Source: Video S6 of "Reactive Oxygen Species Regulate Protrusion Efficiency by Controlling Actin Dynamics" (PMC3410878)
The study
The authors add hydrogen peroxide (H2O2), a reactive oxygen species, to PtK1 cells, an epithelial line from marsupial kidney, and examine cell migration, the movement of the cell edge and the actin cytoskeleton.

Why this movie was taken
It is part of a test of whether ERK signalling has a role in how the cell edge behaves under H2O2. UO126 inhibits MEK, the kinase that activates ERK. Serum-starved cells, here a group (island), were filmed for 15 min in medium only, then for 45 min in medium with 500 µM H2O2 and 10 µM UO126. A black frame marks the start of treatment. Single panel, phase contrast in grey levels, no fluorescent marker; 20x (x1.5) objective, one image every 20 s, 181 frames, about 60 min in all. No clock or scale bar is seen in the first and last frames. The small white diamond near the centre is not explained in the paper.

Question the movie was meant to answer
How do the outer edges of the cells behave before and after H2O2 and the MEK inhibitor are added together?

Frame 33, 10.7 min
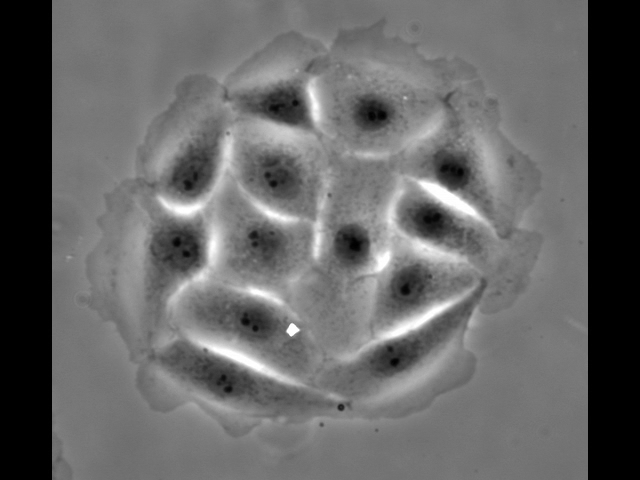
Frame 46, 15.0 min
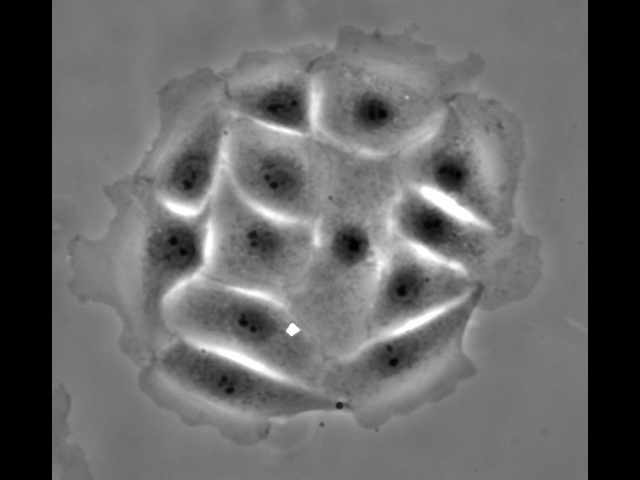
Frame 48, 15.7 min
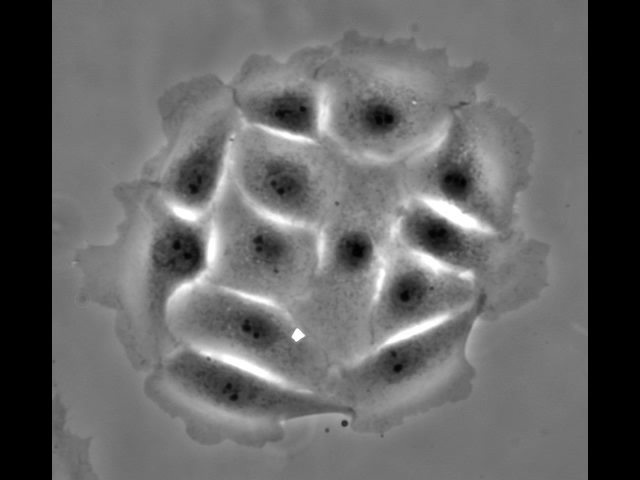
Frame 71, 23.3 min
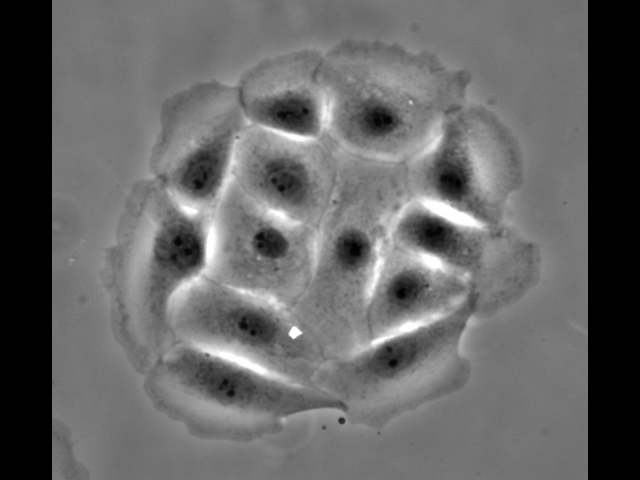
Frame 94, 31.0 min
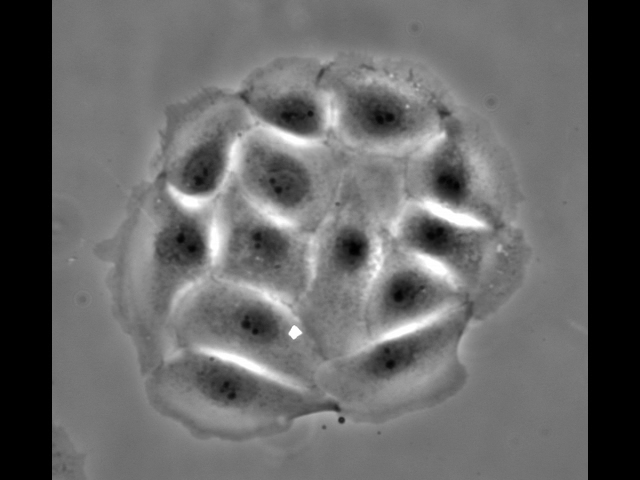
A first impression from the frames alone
One inner nucleus becomes sharply phase-dark within about 2 min, stays so for about 10 min, then recovers. Seen: at 17.0 min this nucleus is diffuse and granular like its neighbours. At 18.7 min it is compact, uniformly darker and crisply outlined. It stays sharp to about 27 min, blurs at 29.0 min and looks ordinary again by 30.7-31 min. No other nucleus does this, so focus or illumination is a poor explanation. During the same period (23-29 min) the halo between this cell and its upper neighbour becomes ragged, then re-forms as a smooth arc. Established knowledge: phase contrast depends on the refractive-index difference between nucleus and cytoplasm, and a sharp dark nucleus often accompanies membrane permeabilisation or chromatin compaction. Inference: the cell may have had a transient membrane leak, ion or volume shock, or reversible chromatin compaction, and then repaired itself within about 12 min, all without leaving the sheet. A simpler possibility is temporary thinning of the cytoplasm over the nucleus. A reversible injury-like episode in one cell would show that cells in one island differ in sensitivity to the treatment.

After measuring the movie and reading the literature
One nucleus in 13 darkens, then recovers
About two minutes after hydrogen peroxide and a MEK inhibitor were added, one of the 13 nuclei in this cell island turned dark and crisp-edged for about eleven minutes and then returned to its earlier look; the cause is untested.

One of the 13 nuclei in this PtK1 island passes through a clear episode after hydrogen peroxide and the MEK inhibitor are added. What it means is untested: the movie has no marker for calcium, ATP, DNA or dye entry, and there is no second movie of this treatment.

Before treatment the nucleus is pale and soft-edged. By about 1.7 minutes after the black frame it is measurably darker, and by frames 58-62 it is nearly black with a crisp outline. Mean grey level falls from 53 to 29, the edge gradient rises from 8.4 to about 15, and the nucleus stays below half-depth for about 11 minutes before returning to baseline at frames 96-98. The other 12 nuclei change far less. Background brightness is steady and a matched blur does not reproduce the change. A global focus dip does add to the late blur.

The first reading needs correction: the nucleus does not shrink, and the ragged borders come later and also occur beside the central cell.

Two further tests narrow the meaning. Texture inside the nucleus did not increase at onset, which speaks against coarse chromatin clumping. Granule motion fell in all 13 cells after the medium change, most in this one (-45%, against -15% to -38%). It recovered by frames 65-70, well before the nucleus did. So the cytoplasm of this cell was affected too, but slowing was not unique to it and may partly reflect refocusing.

An acute ionic or energetic state of the cell is the best single guess, at 40%. It has precedents in rapid, reversible chromatin changes, but texture and the mismatch in recovery times count against it. A taller nucleus or spreading perinuclear cytoplasm stays possible at 30%: darkness summed over the nuclear region rose only 12%. A leak with repair is less likely, since cytoplasm away from the nucleus kept its grey level at the peak. Prophase reversal is unlikely: no threads, nucleoli kept, onset too quick.

No such event was found in 18 nuclei of the control, peroxide-only and scavenger movies. But 1 of 13 against 0 of 18 is no difference (p = 0.42), so neither drug can be blamed.

The figures that concern this treatment, and the passages read, deal with the cell edge and signalling and do not show the episode. The event is real, was not found reported there, and is worth repeating with markers.

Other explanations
Nucleus becomes taller, or perinuclear cytoplasm spreads, 30%. For: uniform darkening with constant outline and no added texture; perinuclear ring (18-20 px) brightens from 100 to 112 by frame 62; the summed darkness inside 20 px rises only 12% (52.6 to 59.1), so part of the change is redistribution. Against: no joint collapse of border halos at onset; flat cells here have pale, outlined nuclei (I_up, and S2 nuclei), so simple thinning should sharpen but not darken. Phase grey level is not calibrated thickness.
Transient membrane leak with repair, 20%. For: onset after oxidant and medium change, granule slowing, later churning cytoplasm. Against: four cytoplasm patches away from the nucleus are unchanged at the peak (116/115/115/118 at frame 50; 112/111/107/118 at 62); no bleb or swelling seen. Dye entry was not tested.
Calcium-driven actin reset, within the remaining 10%. For: it freezes organelles (PMC5140269) and granules slowed here. Against: it reverses within minutes, the nucleus stayed dark about 11 min, and slowing was seen in all 13 cells, not one.
Prophase reversing under stress, under 5%: p38 is activated (Fig. S3F-G), but onset takes 2-3 min, no threads, nucleoli persist.
Focus, exposure or decoding artefact, under 3%.

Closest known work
Nearest opened: PMC3694102. Same: chromatin changes reversibly within about 10 min each way. Differs: whole population, inhibitors washed out, HeLa, FLIM-FRET, no H2O2, no phase contrast. Left as new: a single-cell episode that reverses without a washout shown, in phase contrast, n = 1.
PMC4635527 (opened): ischaemia-like conditions, reversible compaction, no significant nuclear volume change. Differs: 1 h treatment, population, HL-1 cells.
PMC5140269 (opened): calcium-mediated actin reset, organelle freezing, may be limited to single cells. Differs: shorter, actin signal; no nuclear phase-darkening in the passages read.
PMC3217904 (opened): non-lethal resealing pores proposed after serum withdrawal in HeLa. Differs: biochemical release, no nuclear appearance.
PMC13026970 (not opened, abstract): title says H2O2 inhibits membrane resealing after electric pulses, a lead against quick repair.
PMC6223217 (not opened, abstract): review of single-cell wound repair within tens of minutes.

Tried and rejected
Focus, exposure and frame duplication as cause. Nuclear shrinkage. Chromatin clumping by texture: no increase at onset. Second case in L: gradual, began before treatment. R2 edge jump (x1.42): grey level hardly changes, edge ring overlaps border halos. S2 contrast jump of 23.2: no crisp dark nucleus on viewing. Bulk dilution of the cytoplasm: patch levels unchanged at the peak; patches at later frames are unreliable because borders cross them. Granule slowing as unique to the target: rejected, 13 of 13 cells slow. Not run: granule motion across the medium change in the other movies. Cannot be run from these files: dye entry, calcium, DNA label, calibrated phase, UO126 alone.

